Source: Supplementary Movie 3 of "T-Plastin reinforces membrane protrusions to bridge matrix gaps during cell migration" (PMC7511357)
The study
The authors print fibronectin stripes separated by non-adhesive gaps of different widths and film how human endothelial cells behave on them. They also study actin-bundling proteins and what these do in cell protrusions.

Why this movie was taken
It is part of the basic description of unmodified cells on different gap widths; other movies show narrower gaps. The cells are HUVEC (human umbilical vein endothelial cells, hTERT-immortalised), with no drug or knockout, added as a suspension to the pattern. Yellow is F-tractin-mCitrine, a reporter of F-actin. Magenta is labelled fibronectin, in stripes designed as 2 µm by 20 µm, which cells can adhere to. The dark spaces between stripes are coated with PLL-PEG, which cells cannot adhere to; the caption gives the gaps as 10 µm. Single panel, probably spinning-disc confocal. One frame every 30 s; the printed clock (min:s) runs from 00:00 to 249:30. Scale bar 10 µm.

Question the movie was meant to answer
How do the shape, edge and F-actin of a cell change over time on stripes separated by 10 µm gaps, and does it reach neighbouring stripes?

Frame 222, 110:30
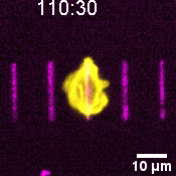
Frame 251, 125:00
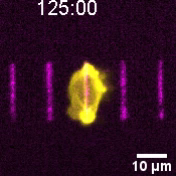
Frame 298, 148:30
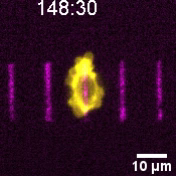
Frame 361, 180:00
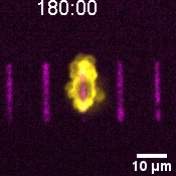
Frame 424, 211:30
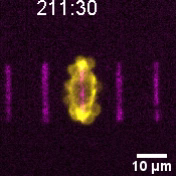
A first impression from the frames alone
Fibronectin uncovered by the cell is much fainter than cell-free stripes, which suggests the cell removes its own foothold. Seen: the bared landing end is still visible at 110:30, faint by 148:30 and nearly lost at 171:00 and later, whereas unoccupied stripes keep a clear signal. Earlier measurements in the notes put it at about a fifth of the starting signal, against about half for free stripes, including a similarly faint one. Known: endothelial cells can internalise fibronectin fragments with α5β1 integrin. Inference: traction, proteolysis or uptake may deplete ligand at the tip. Because depletion and end slipping appear in the same period, ligand loss could cause the slipping. The stripe was thin and faint from the start, so a small absolute loss looks large.

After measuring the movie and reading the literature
Trapped cell seems to pull its foothold inward
In one filmed cell stuck on a single narrow strip of fibronectin, the strip's landing end thins far beyond fading while a patch 2-3 µm further in gains label, so the cell seems to drag its foothold inward rather than simply destroy it.

First, what is missing: this is one cell, no other movie repeats it, and the tests that would settle the cause (myosin or protease inhibition, integrin block, covalently bound fibronectin, imaging after cell removal) are not in the data.

A HUVEC lands on one end of a fibronectin stripe 2 µm wide and 20 µm long, covers it and stays. From about 110 min the landing end slips: the edge withdraws, bares the tip, then blebs back over it, nine times. The first reader noticed that the bared tip is too faint. That is correct. In 7 of 7 bared episodes with no cell above it, the tip keeps a smaller fraction of its start than every measurable free stripe, ending near 0.3, while a similarly faint free end keeps about 0.7 and brighter ones 0.4-0.5. Just inside the tip the fraction is 0.22 against 0.45-0.47. Drift was removed and the black level is not clipped.

'Removes' should become 'mostly moves'. Corrected for fading, the zone 3-8 px from the tip drops to half and the zone 2-3 µm further in climbs to 1.6-2.1 times its start; free-stripe bins stay within 0.83-1.32. The outer/inner index reaches -1.5, against -0.24 at worst on free stripes. The patch hardly moves with the cell edge and is unrelated to F-actin brightness, so it is probably on the substrate. Whole-stripe label matches its neighbours (1.07 against 0.95-1.17), but signal under the cell is biased upward; at worst a net loss of about a fifth remains possible, while the patch survives. The far end changes in the same direction, yet one free stripe dips nearly as far there. Displacement is therefore seen at one end; traction as its cause is inferred.

Does ligand loss cause slipping? The movie cannot say. Clear depletion and the first slips share the 110-125 min window. Later slips retreat further, rows 114 to 102, partly perhaps through F-actin fading.

Among 64 stripes in Movies 1, 6 and 7 none shows a comparable change; Movie 2 is too faded. None has a cell confined beyond about 85 min, so absence is weak evidence.

The paper reports blebbing and failed crossing on wide gaps; Fig. 1f shows 6 min of this cell, and I found no mention of rearranged fibronectin. The class is old: cells clear adsorbed fibronectin into bright structures (PMC3090403) and pull it centripetally during retraction (PMC7360794). New is only the live case of an endothelial cell on a finite printed stripe.

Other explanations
1. Net removal by proteolysis or endocytosis (first reader's emphasis): about 15% as the main cause. For: the end loses label; under-cell bias leaves room for a net loss of about a fifth; uptake held near the tip could mimic a shift. Against: a narrow patch on the stripe line gains label, even after worst-case bias. Not testable without inhibitors or cell removal.
2. Bleaching, faint start, display floor, drift or focus: below 5%. Against: the equally faint S1 end and the other free stripes do not do it; background about 23, not clipped at black; drift removed; bared frames have no cell above them. S2 and S4 are partly saturated early, so S1 is the main control.
3. Yellow crosstalk or chroma subsampling creating the inner patch: 5-10%. Cannot explain the bared-end loss.
4. Ligand loss causes the slipping: cannot tell. Clear depletion appears in the 110-125 min bins, the same window as the first slips at 110 and 120 min. Inner excess at 50-100 min hints at earlier movement, but the index returned to 0.01 at 100 min. Slipping that drags ligand, or feedback, fits equally well.

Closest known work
Nearest: PMC3090403 (opened by keyword): cells on adsorbed fibronectin leave 'black areas (related to the removal of substrate-bound FN) and fibrillar bright areas' by 2.5 h, depending on surface chemistry; it cites Avnur & Geiger 1981 and Grinnell 1986. Same: dark zone plus bright zone from moved label. Differs: fixed, immunostained, uniform coatings.
PMC7360794 (opened by keyword): live AFM of fibroblasts pulling an adsorbed fibronectin layer into fibrils during membrane retraction as peripheral adhesions move centripetally. Same: retraction coupled to centripetal movement. Differs: fibroblasts, uniform layer; it also reports that 400-640 nm light inhibits the process, a point against easy transfer to this movie, imaged every 30 s.
PMC5122980 (abstract only): endothelial α5β1 traffic and fibronectin endocytosis; relevant to the uptake rival.
Left as new: a time course of one endothelial cell on an isolated, finite printed stripe. Searches 27-30 and 32-34 returned no such case; the 1981 and 1986 papers were not opened.

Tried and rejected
Bleaching of a faint stripe: rejected with the equally faint S1 end and other free stripes. Net ligand destruction as the main process: not favoured, but up to about a fifth not excluded. Crosstalk: patch uncorrelated with F-actin, no early excess. Elastic return of the patch on re-extension: shift of only 0.1-0.4 px, within the cell-cover bias. Loss before first slip: not resolvable. Mirror effect at the far end: only suggestive, as free stripe S1 dips nearly as far. First Movie 2 analysis invalid because registration missed a 24 px drift; redone. Movie 5 (ratio display, 4 µm gaps) and Movies 4 and 8 (collagen) not opened as unsuitable.

